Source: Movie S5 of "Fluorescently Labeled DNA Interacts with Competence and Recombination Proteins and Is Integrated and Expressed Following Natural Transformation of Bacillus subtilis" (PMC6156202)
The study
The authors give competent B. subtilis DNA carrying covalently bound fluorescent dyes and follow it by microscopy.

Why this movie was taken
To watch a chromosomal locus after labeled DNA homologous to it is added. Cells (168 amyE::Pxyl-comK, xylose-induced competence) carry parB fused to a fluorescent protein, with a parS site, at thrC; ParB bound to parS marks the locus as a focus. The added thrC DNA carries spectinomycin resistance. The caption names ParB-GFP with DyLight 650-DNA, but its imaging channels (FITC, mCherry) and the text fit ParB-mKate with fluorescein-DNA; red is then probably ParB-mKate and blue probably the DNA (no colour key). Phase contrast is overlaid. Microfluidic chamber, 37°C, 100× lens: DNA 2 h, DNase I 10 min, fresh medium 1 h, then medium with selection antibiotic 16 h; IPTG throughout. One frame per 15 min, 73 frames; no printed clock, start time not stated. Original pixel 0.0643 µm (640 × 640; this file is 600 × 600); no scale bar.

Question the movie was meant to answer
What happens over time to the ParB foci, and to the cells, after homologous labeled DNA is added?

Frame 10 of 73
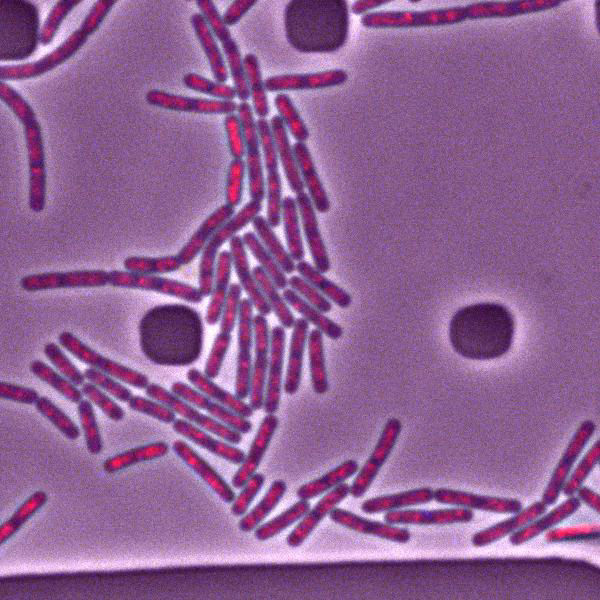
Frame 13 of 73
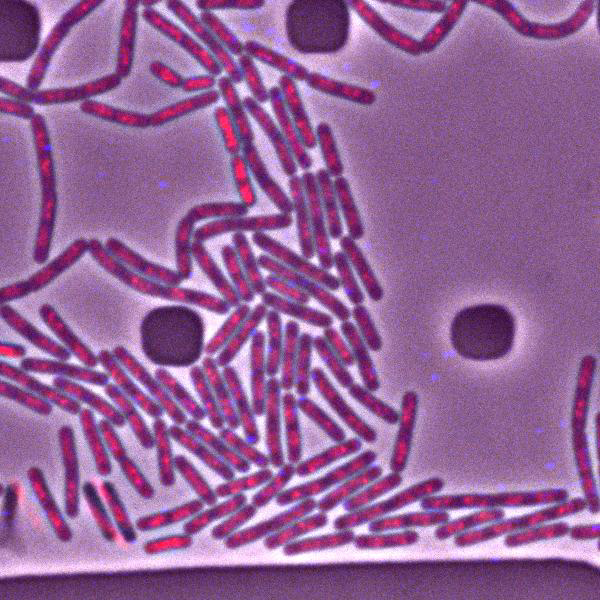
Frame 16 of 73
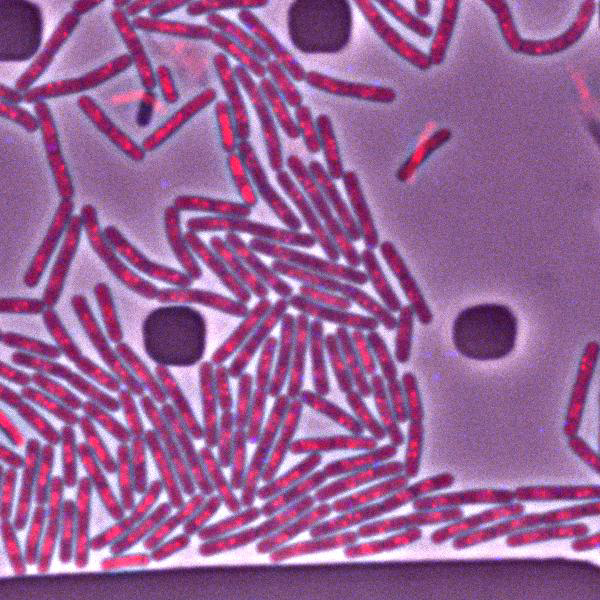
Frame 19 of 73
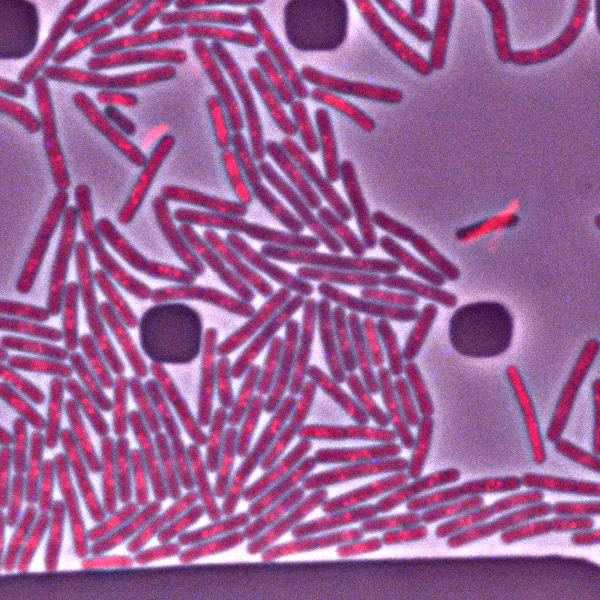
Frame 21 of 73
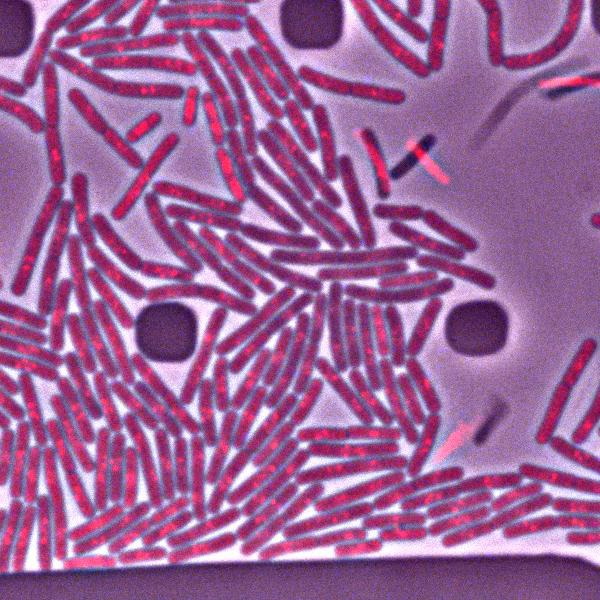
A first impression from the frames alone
Two sisters raise ParB together and nearly stop elongating while neighbours keep doubling. Frames: both cells brighten in ParB from about frame 7, then lengthen only about a third up to frame 23 while neighbours more than double, well before selection is expected. Both sisters share the state, which points to a change in their mother or an inherited expression level. Established: competent cells can delay elongation and division. Inference: this may be a competence-like pause, DNA damage or replication stress, or slow growth that lets IPTG-driven ParB accumulate.

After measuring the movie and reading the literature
Two slow-growing joined cells became rich in ParB
In one movie, one lineage of bacteria (a cell and its two apparent daughters) slowed to about a third of its neighbour's growth rate and became about two and a half times as concentrated in a fluorescent ParB protein, but other slow cells did not brighten, so slow growth alone is not shown to be the cause.

First, the test that came out against the first reading. If slow growth alone concentrated ParB, other slow cells should brighten. Of 7 tracked 45-minute windows in other cells growing below half the median, none was bright, and in other cells accumulation rose with growth (part of that is arithmetic). Competence and SOS reporters, which would test the cause, do not exist in this movie.

The pair itself is real, but it is 1 lineage in 1 movie. In a chain at the left colony edge, one cell (M) becomes two rods that brighten while the cell attached to it, D, stays dim. A septum at mid-M sharpens from frame 5 to 10, so the rods are probably sisters. M and D start alike, at 56 and 51 px, with M dimmer, and elongate at 0.28 and 0.34 per hour to frame 5. Then M's lineage grows at about 0.13-0.20 per hour to frame 13 while D reaches 0.41 and then 0.59 (computed). From frame 7 to 23 the pair lengthens 1.37-fold, as the first reader said. It never fully stops, and after frame 14 the whole field slows.

Total ParB separates dilution from production. By frame 9 the pair is 1.85 times as concentrated as D and holds 1.44 times as much. By frame 13 it is 2.57 times as concentrated but holds only 1.29 times as much. An early surplus (1.9 times D's gain, frames 5-9) is followed by nearly equal gain (1.1 times), so missing dilution makes most of the later contrast. Late pair values are lower bounds because red saturates.

Simple artefacts are unlikely: channels are registered, the phase contribution to red is stable, D shares the edge, and length comes from phase. The blue channel is not raised in the pair, so nothing ties it to labelled DNA.

Repeats are not available. In S4, 3 of 4 bright units are adjacent pairs and 1 is not, judged by eye with kinship unseen; Fig S4 also shows bright neighbours. The passages read in the source paper count foci and do not treat brightness, elongation or sisters.

The nearest known result is that slower growth raises the concentration of an IPTG-induced protein in B. subtilis; competent cells can also delay elongation. What remains is one lineage that kept accumulating ParB while growing slowly. I hold that joint reading at about 50%, and raised expression coming first at 30%. Which came first, and why, is untested.

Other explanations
(1) Raised ParB expression or gene dose first, slowing second or unrelated: about 30%. For: early 1.9x gain in total; other slow cells not bright (0 of 7); bright units exist in S4 and Fig S4. Against: M not brighter at f1 (34 against 42) and both changes appear within 15-30 min, so order is unresolved.
(2) Pure reduced dilution at equal synthesis: about 10%. Against: early 1.9x gain and 0 of 7. For: f9-13 gains nearly equal, though pair totals there are lower bounds.
(3) Artefact of focus, height, shift or scaling: about 3%. Against: shift <=0.15 px, stable envelope, length measured in phase.
(4) Something else: about 7%.
CAUSES OF THE SLOW STATE, scored separately and all untested: competence-like elongation block (PMC4474612), about 15%; for, slow elongation and no division; against, growth continues, blue signal not raised, no reporter. DNA damage or replication stress, about 10%; no marker, and no filaments (rods of about 55-62 px). Antibiotic, about 3%; the field slows only about f14, about 2 h after the pair; the frame-1 time is not stated. The rest is unknown.

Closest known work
Nearest: PMC5524720 (opened in part): B. subtilis with an IPTG-titrated fluorescent protein; slower growth raises concentration because dilution dominates, partly offset by lower synthesis. Same species and inducer; compares populations in balanced growth. Left as new: only one lineage whose accumulation stayed high while it grew slowly.
PMC4474612 (opened in part): cells leaving competence stay growth-limited over 90 min through ComGA and MreB; competence was marked there, not here.
PMC12403567 (opened in part): forced comK blocks division and replication and lengthens cells; this pair is short.
PMC4750204 (opened in part): production and dilution jointly set single-cell concentration; same arithmetic, other cause.
PMC7317962, PMC4896167, PMC3847955: search results only, not opened.

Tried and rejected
Measurements against my first reading: 0 of 7 slow non-pair windows bright; accumulation rises with growth in other cells; no brightness-growth relation before f9 (rho 0.05 and 0.08); S4 rho +0.35, the opposite sign. The S4 value was discarded because its growth came from a fixed threshold on a bleaching signal (41.9 to 37.9), which favours bright cells. S4 brightness against length: rho -0.01, objects mix pairs and single cells. The earlier f12-16 value (rho -0.36, n=40, p=0.02) used overlapping windows and included the pair; without it rho is -0.32 (n=39, p=0.046), and in independent windows -0.40 (n=23, p=0.057). The f9-12 value (rho -0.57, n=12, p=0.05) falls to -0.48 (n=8, p=0.23) in independent windows. First S4 segmentation kept 11 objects. D trace at f10 cut a corner and was redrawn. False septa inside cells were ignored; outer ends were used. Neighbour C changes content between frames and was not used. Tracking at f19 gave -0.36/h, not interpreted, since f20 looks out of focus.

